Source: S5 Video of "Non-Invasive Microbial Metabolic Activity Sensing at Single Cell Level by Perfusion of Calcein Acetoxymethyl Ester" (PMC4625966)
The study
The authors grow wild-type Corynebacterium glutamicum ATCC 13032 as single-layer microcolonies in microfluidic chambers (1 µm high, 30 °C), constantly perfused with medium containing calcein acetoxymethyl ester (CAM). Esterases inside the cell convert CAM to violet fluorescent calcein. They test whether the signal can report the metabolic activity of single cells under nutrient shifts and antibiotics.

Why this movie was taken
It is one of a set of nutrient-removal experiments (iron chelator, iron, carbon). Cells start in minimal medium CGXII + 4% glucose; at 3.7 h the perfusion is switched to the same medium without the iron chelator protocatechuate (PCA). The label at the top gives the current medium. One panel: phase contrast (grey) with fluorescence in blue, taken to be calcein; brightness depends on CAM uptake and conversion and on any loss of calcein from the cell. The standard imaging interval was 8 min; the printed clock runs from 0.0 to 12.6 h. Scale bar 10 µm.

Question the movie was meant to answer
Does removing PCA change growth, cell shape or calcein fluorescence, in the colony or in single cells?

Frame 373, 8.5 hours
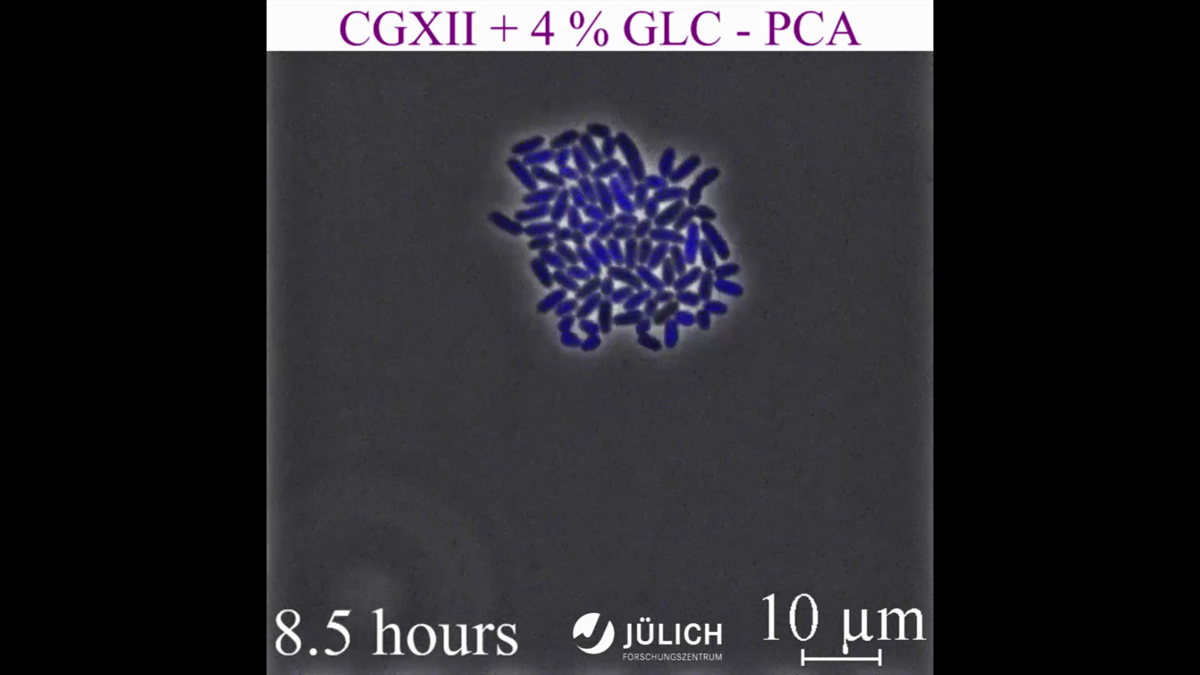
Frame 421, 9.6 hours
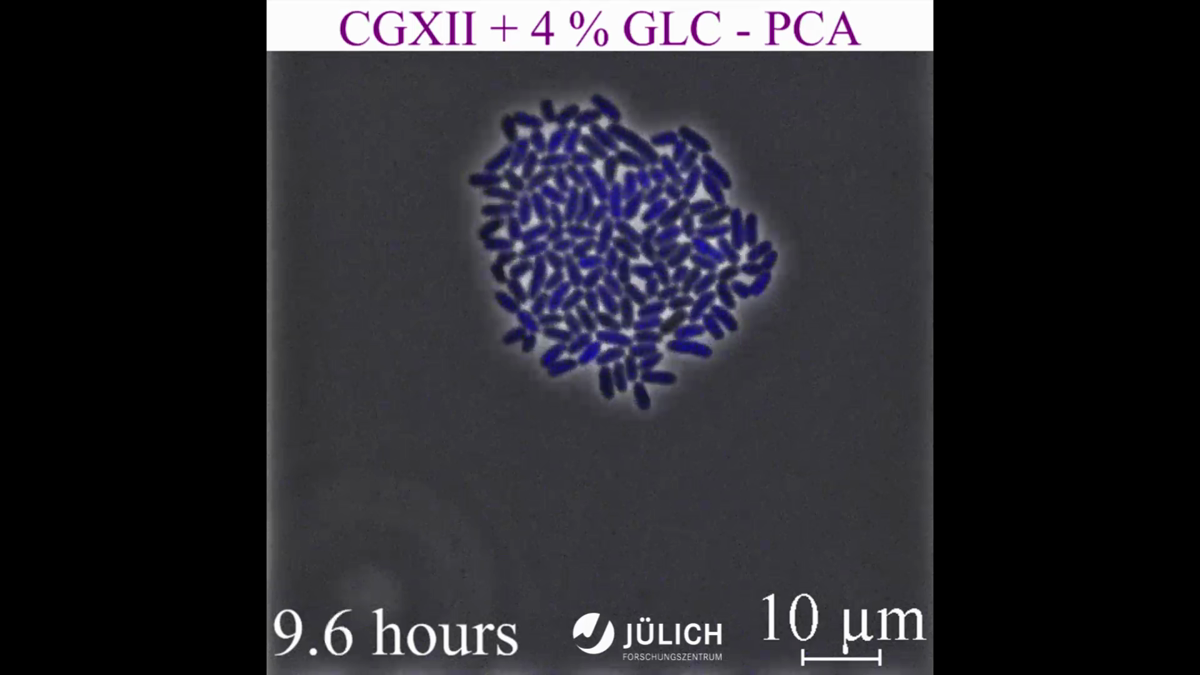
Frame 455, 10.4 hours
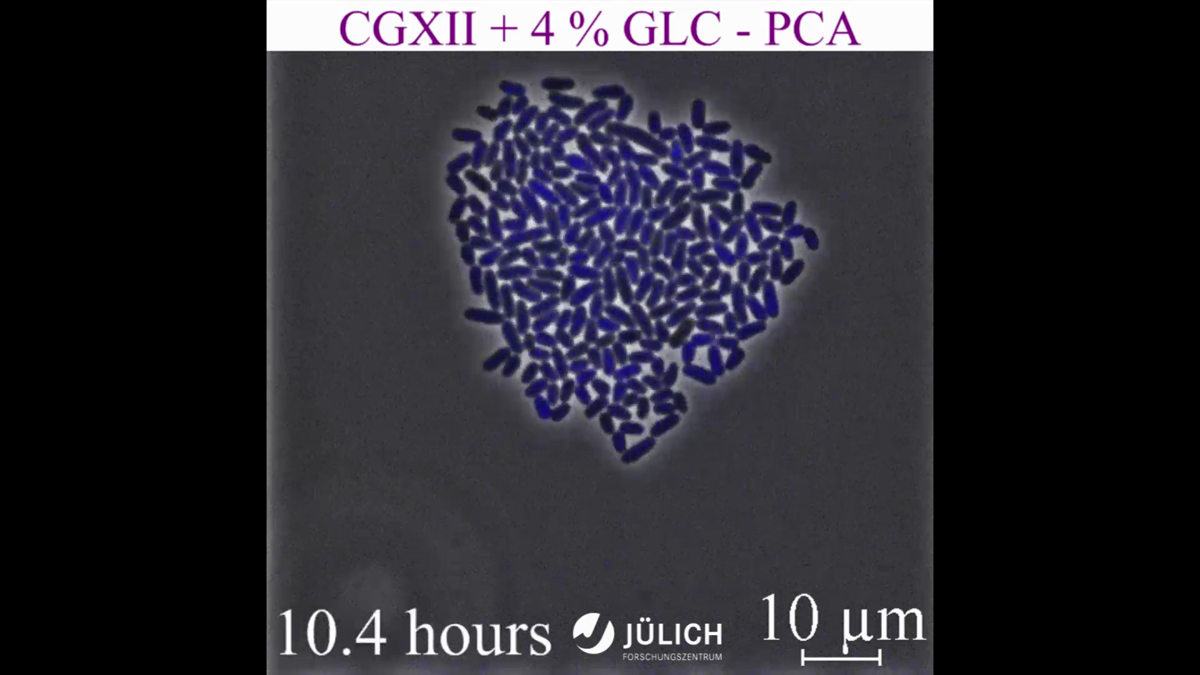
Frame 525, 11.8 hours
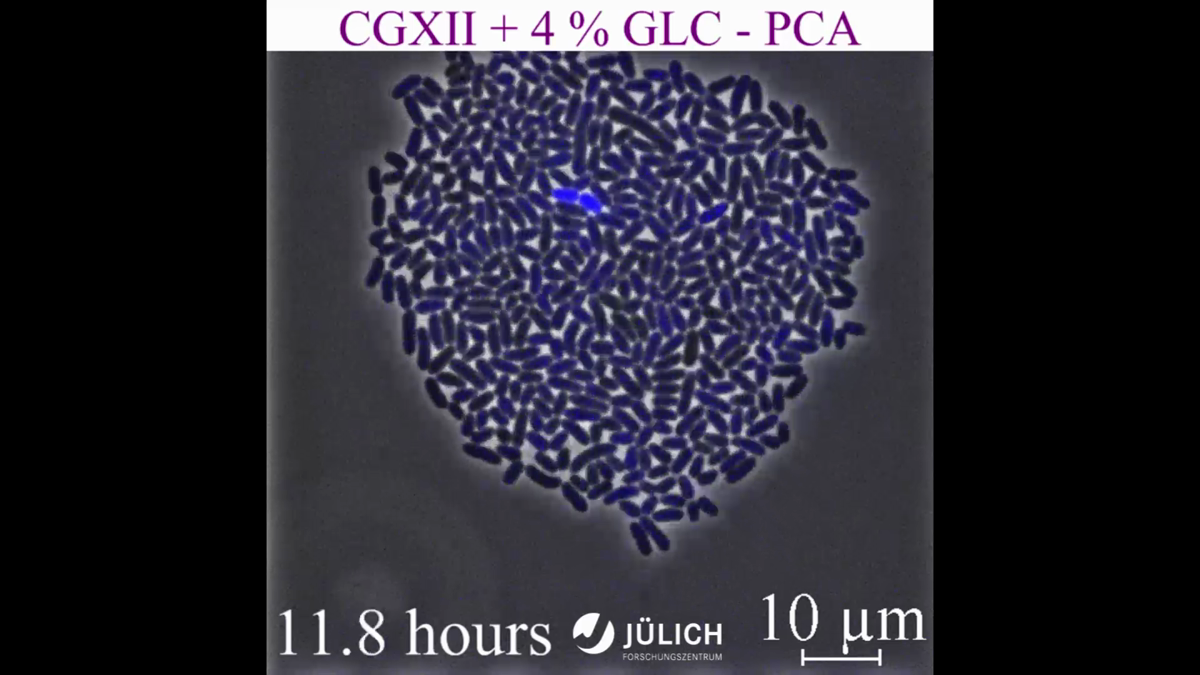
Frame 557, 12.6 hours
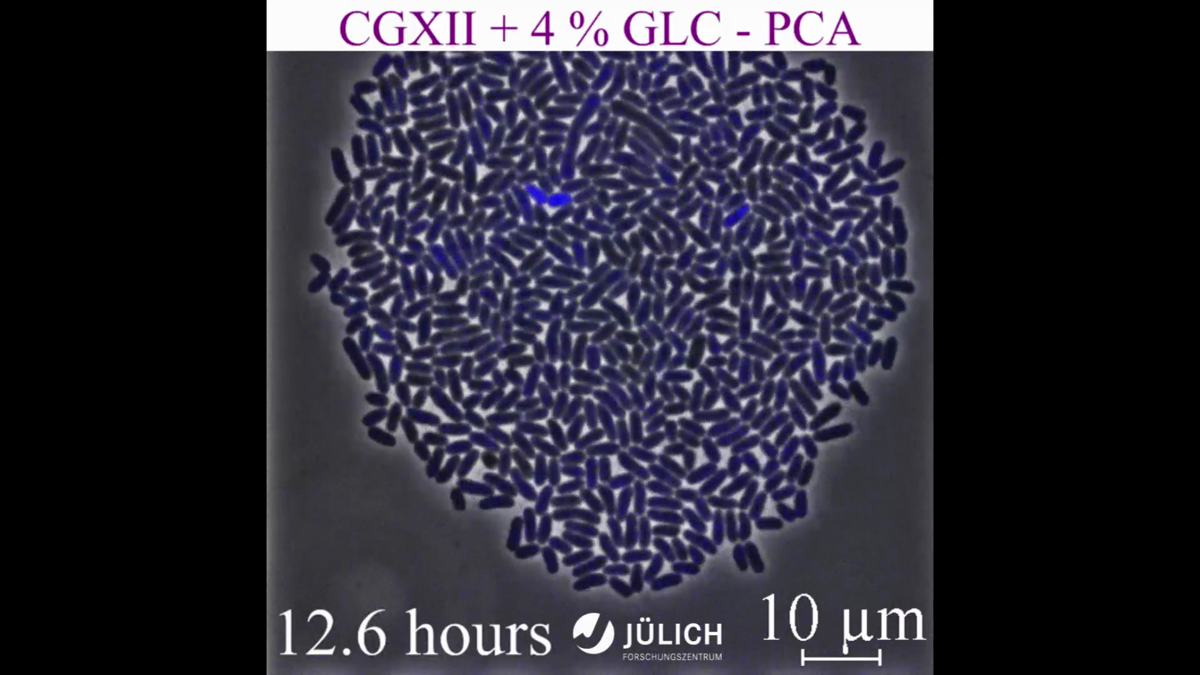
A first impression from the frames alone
A touching pair switches abruptly to intense calcein, then neither grows nor divides for two hours. Seen: against a low, fading colony signal, two end-to-end rods brighten between 10.4 and 10.6 h, stay intense to 12.6 h, keep roughly the same length and do not divide while neighbours multiply. Established: calcein level is CAM entry and cleavage minus export, leakage and dilution. Inference: loss of dilution is too slow for a jump within one or two imaging steps, so CAM entry must have risen or efflux failed, while the membrane still retains the charged product. If so, the brightest 'metabolic activity' signal marks failing cells, the opposite of the intended readout. Both cells switching almost together suggests an event shared by sisters, or one set up in the mother before separation.

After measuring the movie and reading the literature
Two sister bacteria stop growing and glow brightly
In one growing bacterial colony, one pair of freshly separated sister cells stayed near newborn size and became far brighter with the activity dye than their neighbours within about an hour of birth, a rare state that the authors already describe for cells recovering from iron or carbon shortage.

What could not be tested comes first. The movie has no efflux or uptake measurement, no death stain, no dye-free control and no late control with PCA, so cause and mechanism remain inference.

What is seen concerns one pair. A long rod at about 9.7 h (frame 429) has split by frame 434 into two touching rods, which I follow to the end with one weak link at frames 459 to 461. They are very probably sisters. Neither divides in about 2.9 h, while dark colony area grows 2.3-fold over 2.1 h. Their lengths begin at 26.5 and 22.1 px and end at 25.5 and 24.6 px. The trace is not perfectly flat: one cell reached 28.3 px before falling to 24.4, and the other ended about 11% longer. Segmentation error or a wrong match may explain this. I did not measure matched newborn neighbours.

The brightening follows birth and is less abrupt than reported. One sister was about twice its local median before 10.4 h, at least two image steps ahead of the other. Both then rose from 59 and 77 display units to 188 and 195 over two steps. The image before the jump is badly compressed and the plateau lies near the display ceiling, so true speed and contrast are unknown. The display value falls by about a fifth late on. One weaker bright cell also appears.

The paper already describes this state: non-growing active cells are its brightest class, and Fig 8 and S9 show a cell that brightens soon after birth and does not grow. Such cells occurred in all 10 chambers after carbon return. So brightness in these cells is part of the intended readout, not its opposite.

For mechanism, the authors show that calcein export needs energy. Reduced export is my favoured inference, but starved cells fill over hours, and stationary Salmonella take up little dye, so raised entry stays open. Death within the movie is less likely, since lysed cells lose dye.

Left as new is one pair in which both sisters switch, after the picture in Fig 7B was taken. Of two traced events only this one is shared; in S9 the sister stays dark. One pair may be chance or a local event, and S1 ends too early to judge PCA. Counting bright cells and their sisters in raw images, with propidium iodide alongside the dye as in PMC5007472, would decide it.

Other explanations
(1) Raised CAM entry, perhaps through an envelope defect, as main mechanism within the best reading: about 35%. For: fast rise, touching new poles. Against: nothing specific; not measured. (2) Cells dying: about 15%. For: no division. Against: lysed cells lose dye and the pair keeps it. The late fall in display value could be early decline; death after the movie cannot be excluded. (3) Autofluorescence: about 5%; no dye-free movie; the matching state in S9 and Fig 8 argues against but was also taken with dye. (4) Compression or display artefact as the whole effect: under 3%, because the signal follows the moving pair through about 16 image steps; compression does affect the onset. (5) Caused by PCA removal: cannot tell; 1 pair, about 6 h after the switch, mean growth and signal little changed. (6) Wrong match of A at frame 459-461, so that A is not B's sister: about 10%.

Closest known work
Nearest: PMC4625966 (source, opened). Same organism, dye and bright non-growing state arising soon after birth; differs in following iron or carbon return, and in S9 only one sister switches. Left as new: 1 pair in which both sisters switch, under glucose after PCA removal. PMC5007472 (opened by keyword): same group, same dye with propidium iodide; apparently tolerant cells are intensely fluorescent; spontaneous propidium-positive cells below 0.01%; antibiotic context. PMC8510537 (opened by keyword): in Salmonella, efflux matters mainly in growing cells and stationary cells accumulate little dye because of low permeability; this points against a general rule that arrested cells fill with dye. PMC6173762 (opening only, not opened): iron-triggered prophage induction in some C. glutamicum cells; a possible trigger, untested.

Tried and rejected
Rejected: a one-step, simultaneous switch (B already raised at 447-453 and ahead of A). Rejected: brightness as the opposite of the intended readout (Fig 3A makes non-growing active cells the brightest class). Dropped: a third neighbour, which dimmed and elongated or divided. Failed check: the automatic outlier count missed the S9 cell. Not done: lineage tracing in S12, a matched newborn length control, length of the second bright cell. Two searches found no closer match, but the search covers titles and abstracts only.

